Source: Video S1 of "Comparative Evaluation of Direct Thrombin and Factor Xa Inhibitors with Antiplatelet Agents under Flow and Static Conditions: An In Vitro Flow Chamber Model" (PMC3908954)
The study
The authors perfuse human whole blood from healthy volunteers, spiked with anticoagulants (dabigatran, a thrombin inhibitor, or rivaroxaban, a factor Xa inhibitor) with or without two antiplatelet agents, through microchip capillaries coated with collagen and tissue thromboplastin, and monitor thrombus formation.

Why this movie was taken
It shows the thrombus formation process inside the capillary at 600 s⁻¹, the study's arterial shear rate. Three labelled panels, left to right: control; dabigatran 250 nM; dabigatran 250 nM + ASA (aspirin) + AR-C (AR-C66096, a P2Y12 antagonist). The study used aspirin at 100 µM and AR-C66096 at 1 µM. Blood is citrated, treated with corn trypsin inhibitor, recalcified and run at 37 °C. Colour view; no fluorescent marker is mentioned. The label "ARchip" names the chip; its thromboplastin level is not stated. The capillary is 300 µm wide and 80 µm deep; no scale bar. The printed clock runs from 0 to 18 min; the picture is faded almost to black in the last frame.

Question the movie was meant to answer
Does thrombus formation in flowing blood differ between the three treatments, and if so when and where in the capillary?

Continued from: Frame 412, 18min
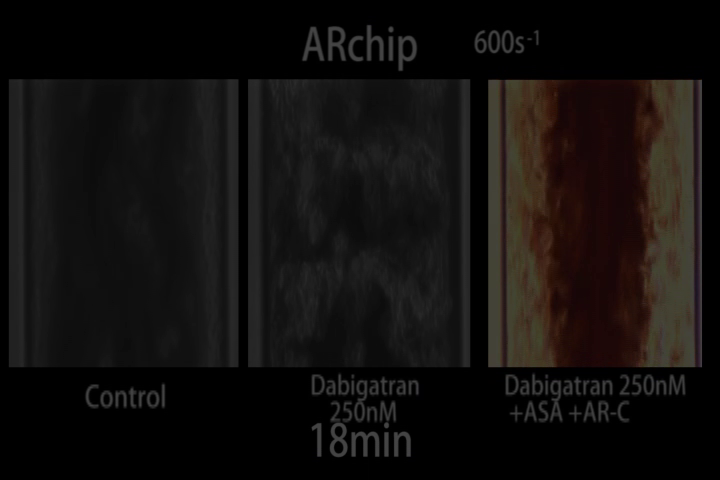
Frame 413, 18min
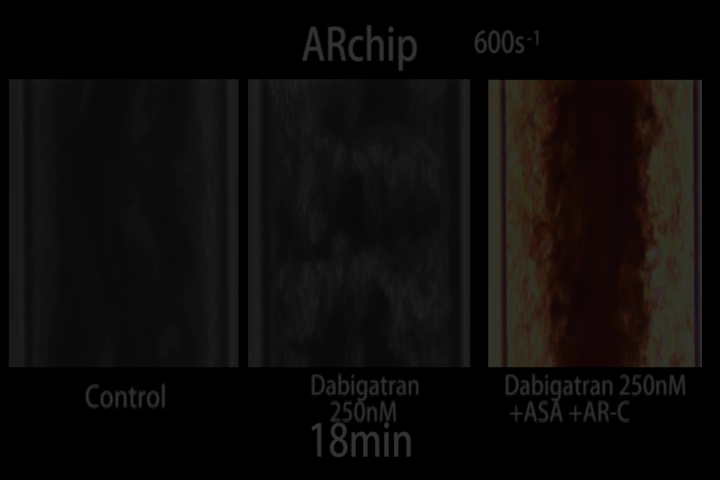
The triple-treated thrombus does not visibly change as the record nears its end. The ring-shaped structure in one wall deposit and the rounded pale body opposite move on together with the scan, and the red-cell lane between them stays unbridged. The dimming is the edit fade; semi-transparent deposit still borders the lane, so none has been lost. The platelets probably remain held by collagen adhesion and αIIbβ3 bonds, though an open lane does not prove flow.

The frozen control picture still has broad dark lanes between its elongated thrombi, whereas the dabigatran picture has aggregates arching across nearly the whole width. My inferred closure order is therefore only tentative: the control could have closed elsewhere along the capillary, or the lanes could hold stagnant red cells, but neither is shown. The better-supported conclusion is that thrombin inhibition alone still permits bridging by 12 min, while adding thromboxane and P2Y12 blockade leaves an unbridged lane at 18 min in the stretches viewed.

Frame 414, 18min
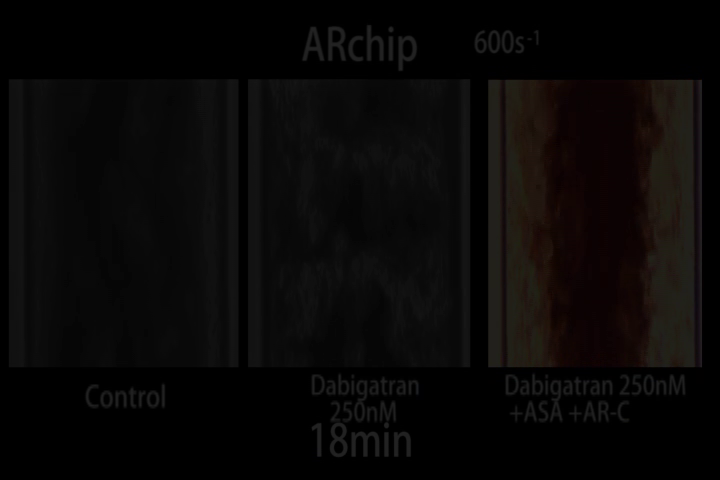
The triple-treated platelets show no detectable growth or detachment as the record fades out. Their wall deposits keep the same inner edges, and the red-cell lane between them remains unbridged. The ring-shaped structure and finer texture are now smoothed by the fade and compression, so their loss of detail does not mean that the thrombus is dissolving or retracting.

The deposits are probably still held by collagen adhesion and αIIbβ3 bonds, but this moment is too brief to show whether accumulation has slowed. The frozen control and dabigatran pictures add no 18 min state, so the last live comparison of the two drug regimens remains 12 min. By then thrombin inhibition alone had allowed near-bridging, whereas added thromboxane and P2Y12 blockade had limited inward growth, as far as one run of each can show.

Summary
Flowing blood meets collagen, which captures and activates platelets, and tissue thromboplastin, which starts thrombin generation. Thrombin, ADP and thromboxane A2 then recruit more platelets, and thrombin also makes fibrin. Platelet masses showed here as pale areas displacing red cells. Thrombi in this chip are described elsewhere as fibrin-rich (PMC5547037), but fibrin was not resolved.

At 0 min all three capillaries were free of visible thrombus. By 6 min all carried deposits: control masses left only a narrow lane in places, dabigatran deposits were broad along the walls with faint mid-lumen patches, partly hidden by poor focus, and triple-treated wall layers were about 35 µm deep. At each later time the scan returned to the same stretch, so growth can be compared place by place. Under triple treatment the layers thickened to nearly 60, 70 and 90 µm at 9, 12 and 18 min, and the red-cell lane narrowed from about three quarters of the width to two fifths without being bridged. Dabigatran-treated blood changed little for certain from 6 to 9 min; between 9 and 12 min its wall lobes and mid-lumen islands enlarged and fused, and the share left to red cells fell from nearly six tenths to a third.

All growth fell within cuts; within each live segment the view scanned anchored thrombus. Control from 9 min and dabigatran at 18 min are still pictures, perhaps marking occlusion, which was not seen.

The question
Partly. Thrombus formation differed between treatments, most clearly in place and, by 12 min, in extent. At 6 min, control blood had large masses across the lumen, dabigatran deposits lay mostly along the walls with faint central patches, and triple-treated deposits were confined to the walls. At 9 min the two drug regimens covered similar shares of the view, but only dabigatran alone had mid-lumen islands. The 12 min frames give the best drug comparison: near-spanning aggregates with dabigatran, against wall layers beside an open centre when aspirin and AR-C66096 were added. At 18 min that lane was still unbridged.

Timing is known only to the sampled minutes: onset fell between 0 and 6 min in every capillary. Closure times, flow, and the separate effects of aspirin and AR-C66096 cannot be read, and one run per treatment limits comparison between drugs.

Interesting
1. Triple-treated platelets kept thickening the side-wall layers, by about 20 µm from 6 to 9 min and about 4 µm per minute afterwards. Lower shear near the channel corners may let collagen adhesion, P2Y1 or residual thrombin sustain them. The pattern is clear; the cause is a guess. Test with round channels, GPVI or P2Y1 blockade, and a higher dabigatran dose.

2. Dabigatran-treated bridges and arches at 12 min arose where separate islands stood at 9 min, and faint ones at 6 min, or across lanes open at 9 min. Islands seeded early may raise local shear and von Willebrand factor-dependent capture until they fuse, or the coating may be uneven. The shared sites are clear; the cause is uncertain. Test by mapping the coating, imaging the sites continuously through the 9–12 min gap, and blocking the A1 domain of von Willebrand factor.

3. Reddish tufts and a ring lay within the triple-treated wall deposit at 18 min and moved with it during the scan. They may be red cells trapped by merging aggregates or residual fibrin. Trapping is moderately likely; a fibrin role is speculative. Test with confocal imaging of labelled red cells, platelets and fibrin.

